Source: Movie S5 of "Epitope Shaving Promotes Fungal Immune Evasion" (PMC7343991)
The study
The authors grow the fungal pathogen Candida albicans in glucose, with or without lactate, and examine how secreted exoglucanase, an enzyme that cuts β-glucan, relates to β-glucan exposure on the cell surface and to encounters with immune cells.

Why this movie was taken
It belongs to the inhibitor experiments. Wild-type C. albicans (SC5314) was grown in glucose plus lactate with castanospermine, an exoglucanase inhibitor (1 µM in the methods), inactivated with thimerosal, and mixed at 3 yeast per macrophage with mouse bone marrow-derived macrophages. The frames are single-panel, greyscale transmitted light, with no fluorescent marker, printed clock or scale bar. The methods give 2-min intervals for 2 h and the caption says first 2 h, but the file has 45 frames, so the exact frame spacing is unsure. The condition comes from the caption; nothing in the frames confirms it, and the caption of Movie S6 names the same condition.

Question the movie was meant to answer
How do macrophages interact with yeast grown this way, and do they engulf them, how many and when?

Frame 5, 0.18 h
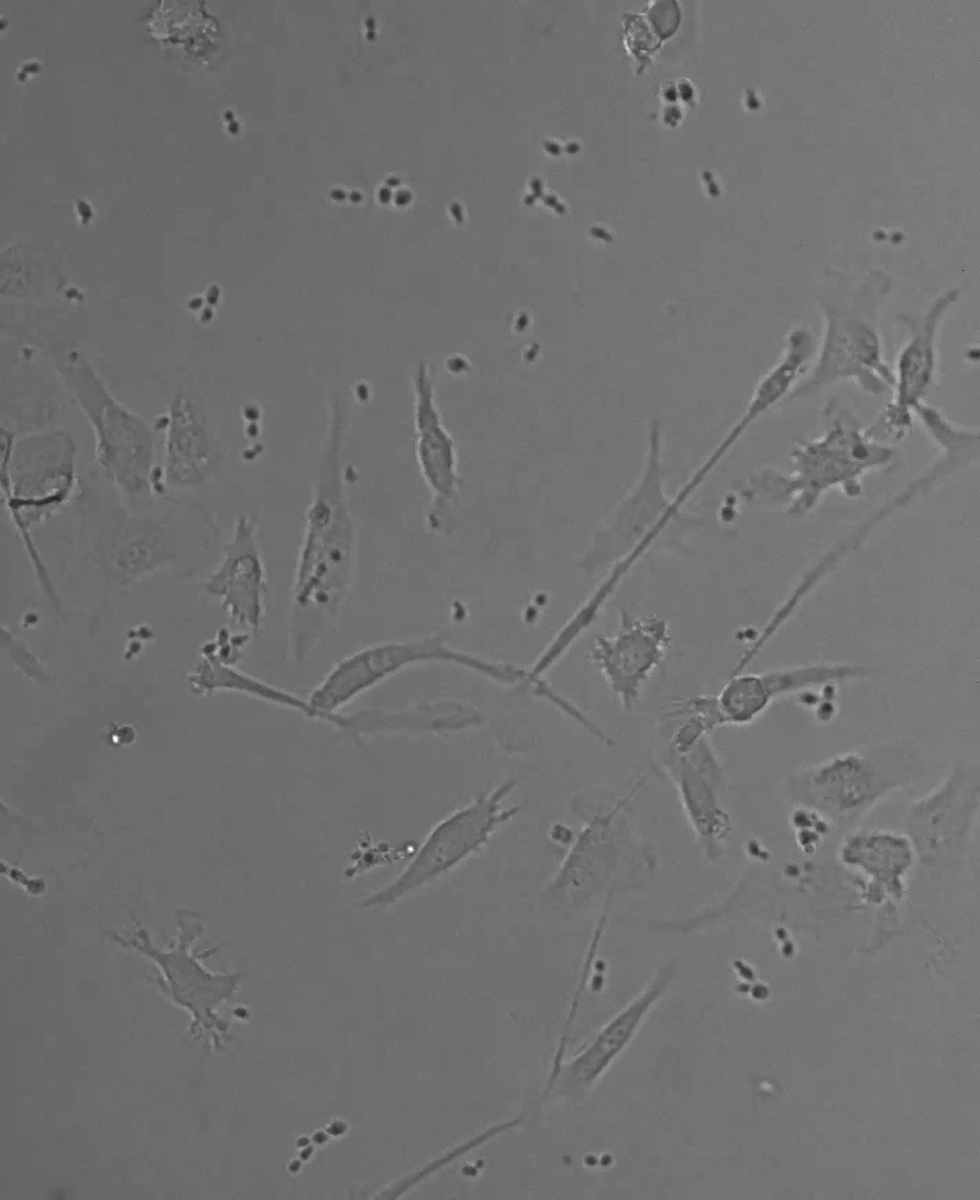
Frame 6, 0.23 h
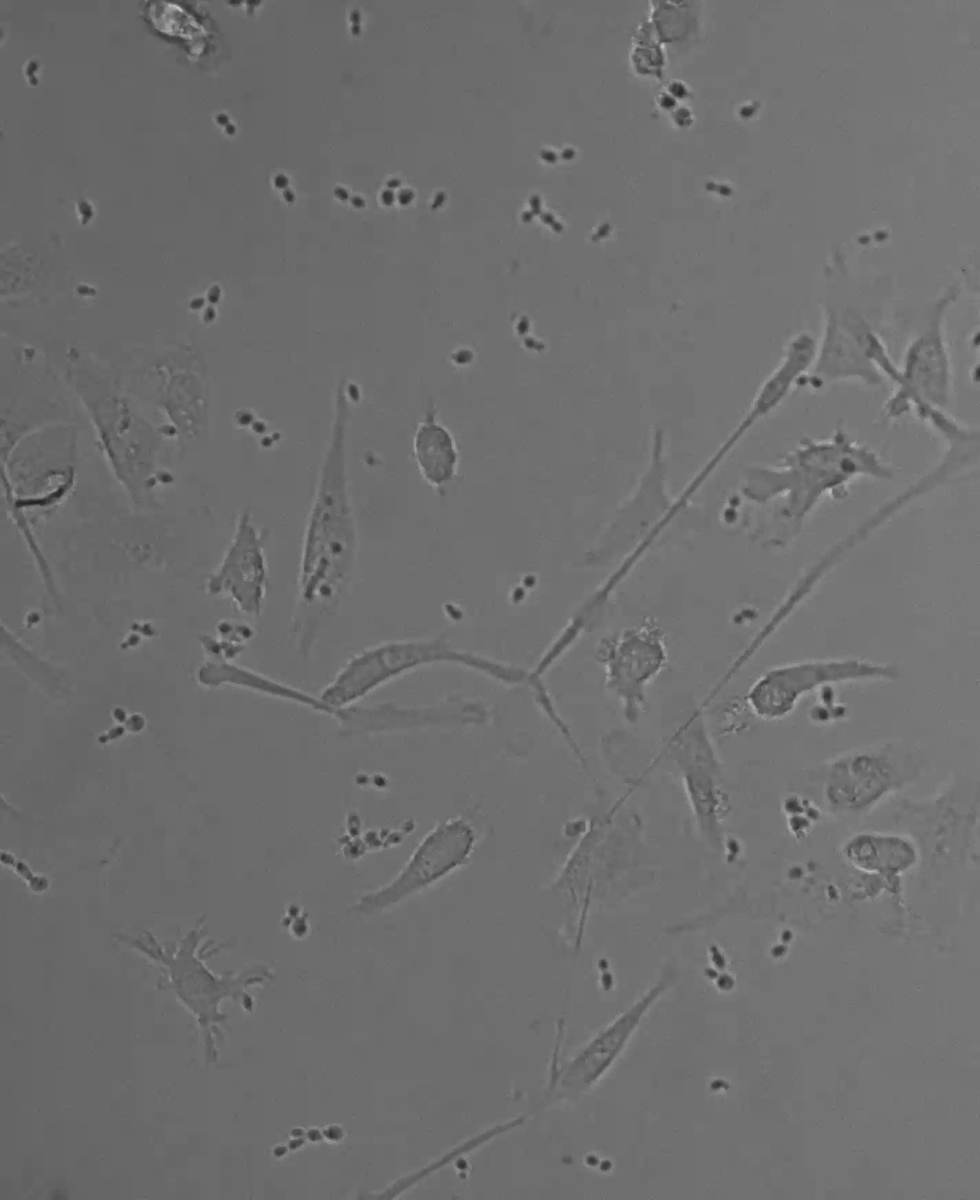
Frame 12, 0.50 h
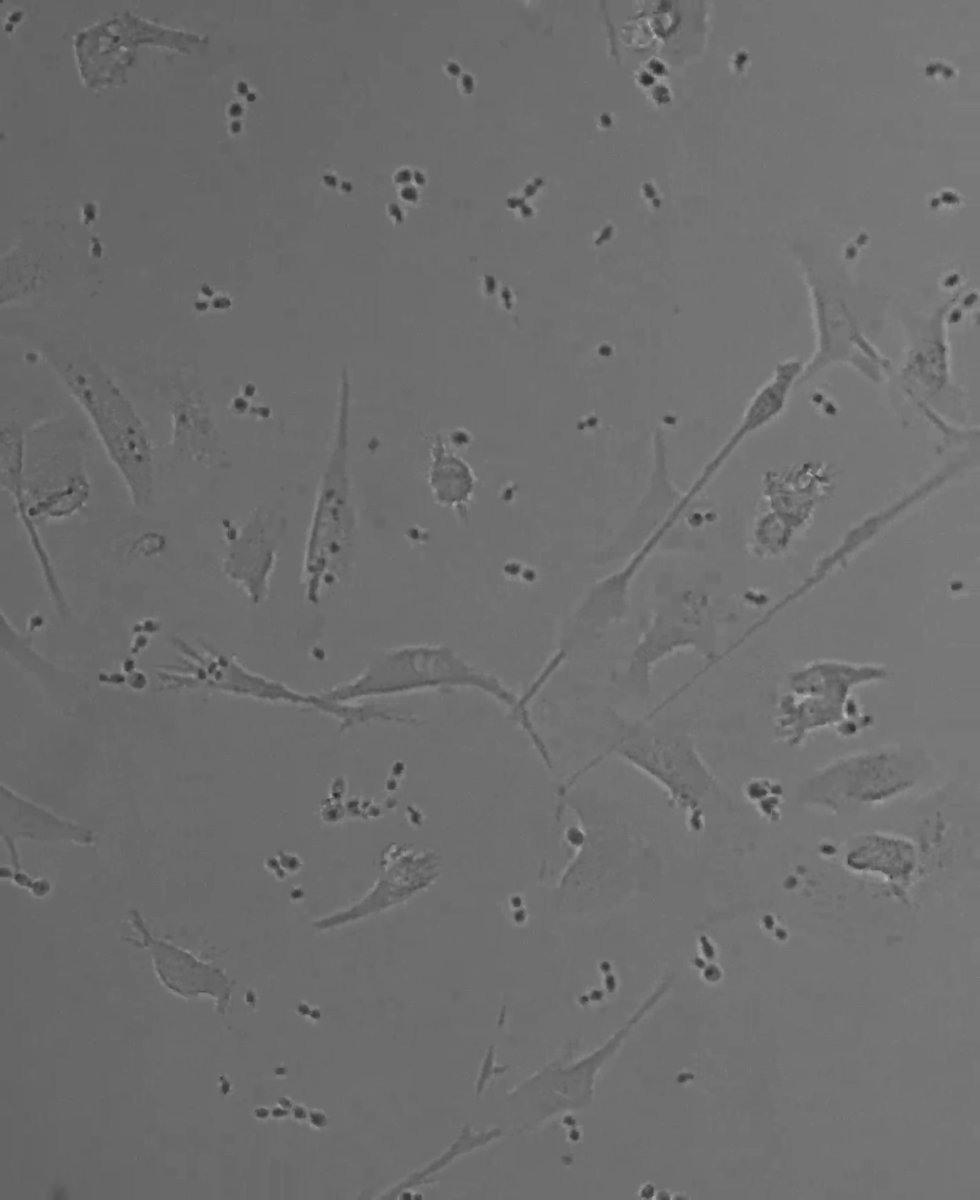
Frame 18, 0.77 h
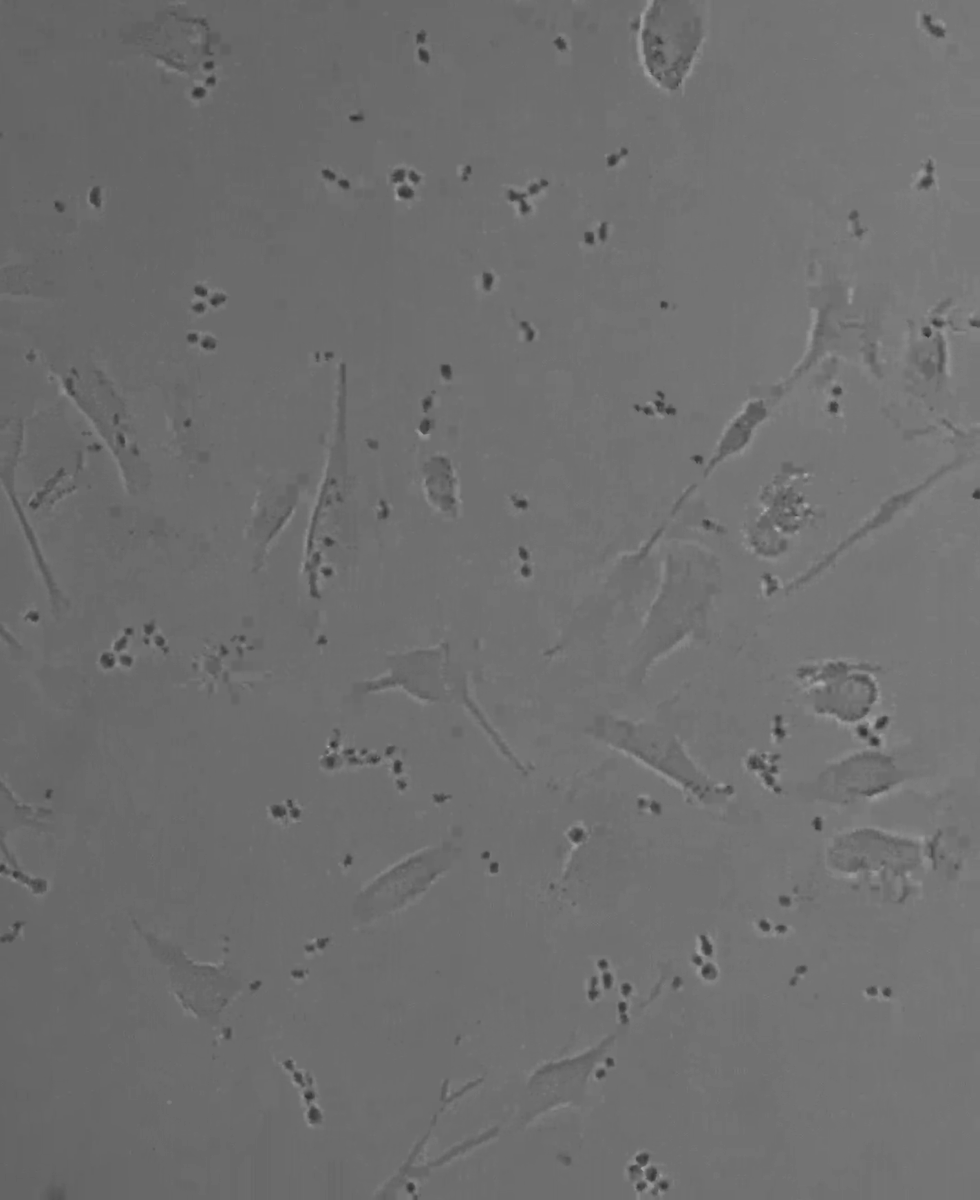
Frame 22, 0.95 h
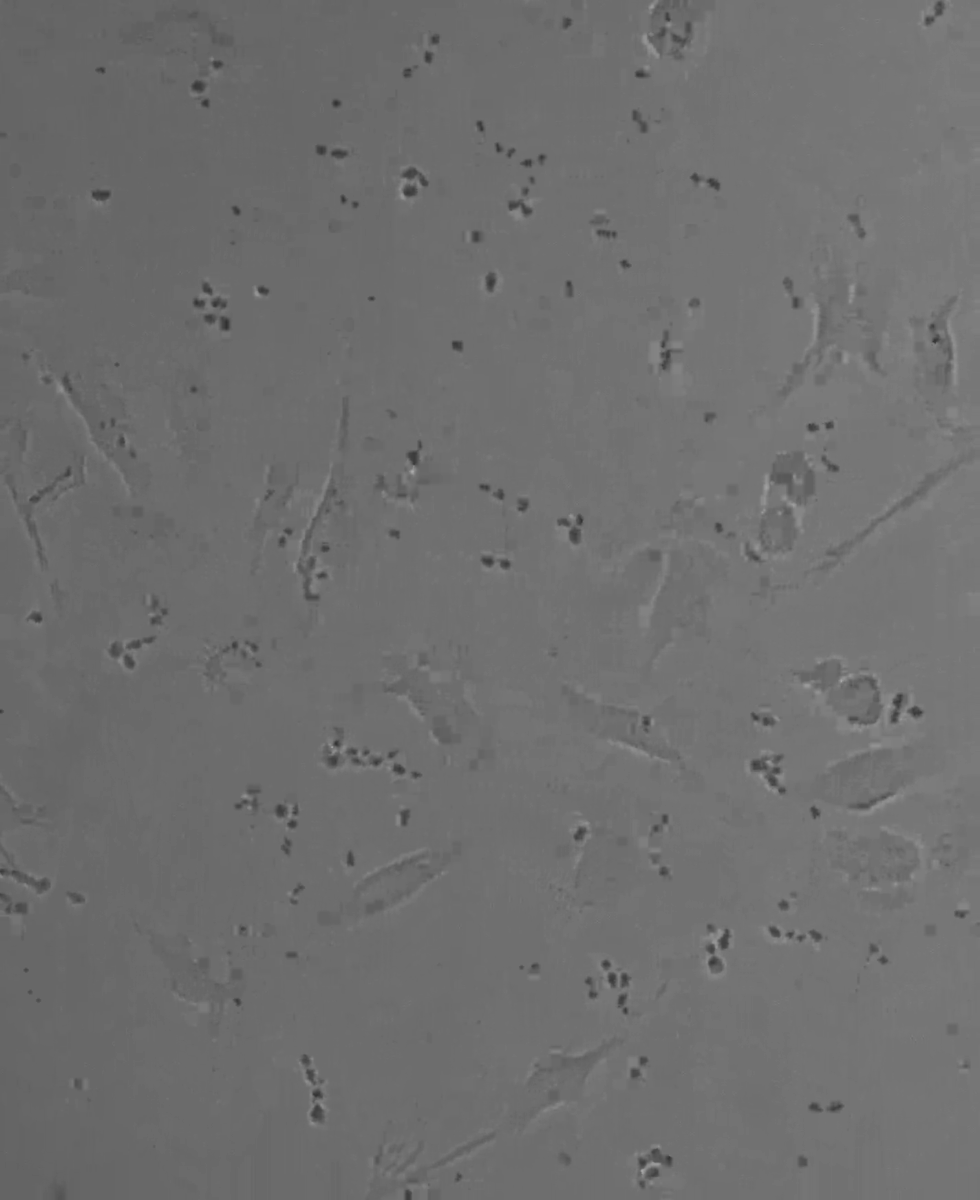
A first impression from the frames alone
Long idle contact, then a whole clump taken in within about two recorded steps. Frames: a clump of roughly five or six yeast lies beside or against the tip of this macrophage from about 0.18 h to 1.27 h while the cell hardly moves. By 1.36 h the free clump is gone and yeast-sized dark bodies fill a newly blunt front. They stay together and shift rearward by 1.45 h. Known: killed yeast cannot move, and phagocytosis usually follows stable binding within minutes. Inference: the delay of about an hour and the all-at-once entry suggest that the macrophage switched state (polarity, receptor clustering or activation) rather than that prey was scarce. A multi-yeast phagosome or macropinocytic-type engulfment is possible. A small gap before 1.27 h, with no true binding, would explain the wait more simply.

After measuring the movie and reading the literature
Macrophage swallows yeast clump after on-off contact
In one movie, one mouse macrophage appeared to take in a clump of about six killed Candida yeast within about two frames, but the long wait before it was not steady contact, because the cell and clump were clearly apart for part of that time.

One macrophage in one movie appears to take in one clump of roughly six killed yeast. The test that would prove entry, an outside-only stain or z-stack, does not exist for these files, so internalisation is inferred. What is seen: at frame 28 the clump's tail meets the cell tip; at 29 it has become a compact rosette; at 30 a blunt front half covers it; by 31 no free clump is left; at 32-33 dark bodies lie together inside the outline, without the bright halo of free yeast. These frames are sharp and without a large shift. An automated count of internal bodies failed its control, so no ingested number is given.

The claimed hour of idle contact is refuted. The clump was 18-43 px from the cell at frames 5-8 and 17-26 px away at 12-16, about two yeast widths or more, and at 12-15 the nearest strip is at background grey. Over frames 3-14 the clump moved away by tens of pixels while the estimated field shift was small.

A shorter wait may remain. From frame 17 a thin lamella seems to reach the clump, which is then the least mobile of eight tracked groups. If that was binding, entry took about 13 steps, 26-35 min. Several measurements speak against firm contact: the deficit beside the clump is weak and the control side reaches the same level at frames 28-29; the mask gap is 9-11 px at 19-21 and 13-16 px at 25-26; compression is heaviest to about frame 23. The final approach of about 30 px looks like pulling, but ranks fifth of 48 groups.

The simplest account is on-off encounter, then ordinary uptake: frame 28 to enclosure is 4-8 min, similar to published C. albicans timings for single targets (PMC3305454). Earlier touches without uptake go against a rule of uptake on contact, but slow, failed and broken contacts are also described, as are retraction of tethered targets and intake of joined beads. A switch of cell state is untested, not excluded.

The source paper's Figs 5 and 7 give mean uptake only, and the passages read give no contact history; other figures and supplements were not opened. Five other movies, sampled in parts, gave no clean repeat and one blurred parallel in S1. Nothing here bears on castanospermine.

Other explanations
1) Held clump, then a switch of cell state (about 12%). FOR: possible thin contact at 17-24 without uptake; clump static at 17-26 (least of 8); a single yeast at the same cell's edge at about frames 26-33 is gone from the edge at 34 (by eye). AGAINST: clear gaps before frame 17; mask gap of 13-16 px at 25-26; deficit near control level at some frames; no state marker. Untested. 2) Tether and pull, a possible part of any account (about 40%, not exclusive). FOR: 29.6 px net toward the cell. AGAINST: fifth of 48 groups, no tether resolved. 3) Clump slid over or under the cell, not internal (about 12%). FOR: no outside stain, flat projection. AGAINST: bright yeast halos are lost at 30-33 and dark bodies stay with the cell to frame 45; counts of bodies are unreliable. 4) Splice, drift or decoding artefact (about 3%): estimated shifts are 0-7 px per step and frames 26-33 are sharp. 5) One shared phagosome or macropinocytic entry versus several phagosomes: cannot be told.

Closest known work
Nearest: PMC3305454 (opened, passages). Video microscopy of C. albicans uptake: 6.7 min live, 4.2 min UV-killed in J774.1; about 1.5% of wild type took over 30 min; 41% of contacting efg1 mutants were not internalised despite prolonged contact. Same: organism, staging, slow and failed contacts. Differs: no clump or leave-and-return history in the passages read. Others opened, passages only: PMC3791455, filopodia hold E. coli for up to 40 min, some contacts break, a lamellipodium then picks up; differs: bacteria. PMC6032007, protrusions contact beads, retract and tether them; differs: transfected RBL cells, beads. PMC11596049, macrophages take in coupled bead clusters; differs: IgG beads held by capillary. PMC8053999, macrophages fold Candida hyphae; differs: hyphae, mostly after engulfment. Left as new: only this one example of a killed-yeast clump that touches, parts, returns and is taken in together. Kress 2007 (PMC1913848) was seen only as a reference, not opened.

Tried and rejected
Template tracking drifted as the clump rotated and its controls failed; replaced by segmentation and a field-shift vote (only 11-20 supporting pairs in early frames). Counting internal bodies by local minima fails its control: 13 minima before entry at frame 26 and 14 after it at 33, so no ingested number is claimed; 'about 5' is by eye from the strong minima. Pull versus chance: fifth of 48, not decisive. Immobility at 17-26: least of only 8 groups. Thin-contact profile: control side reaches the same weak level at frames 28-29. Priming search gave nothing useful. Frame spacing unresolved, so durations are ranges.

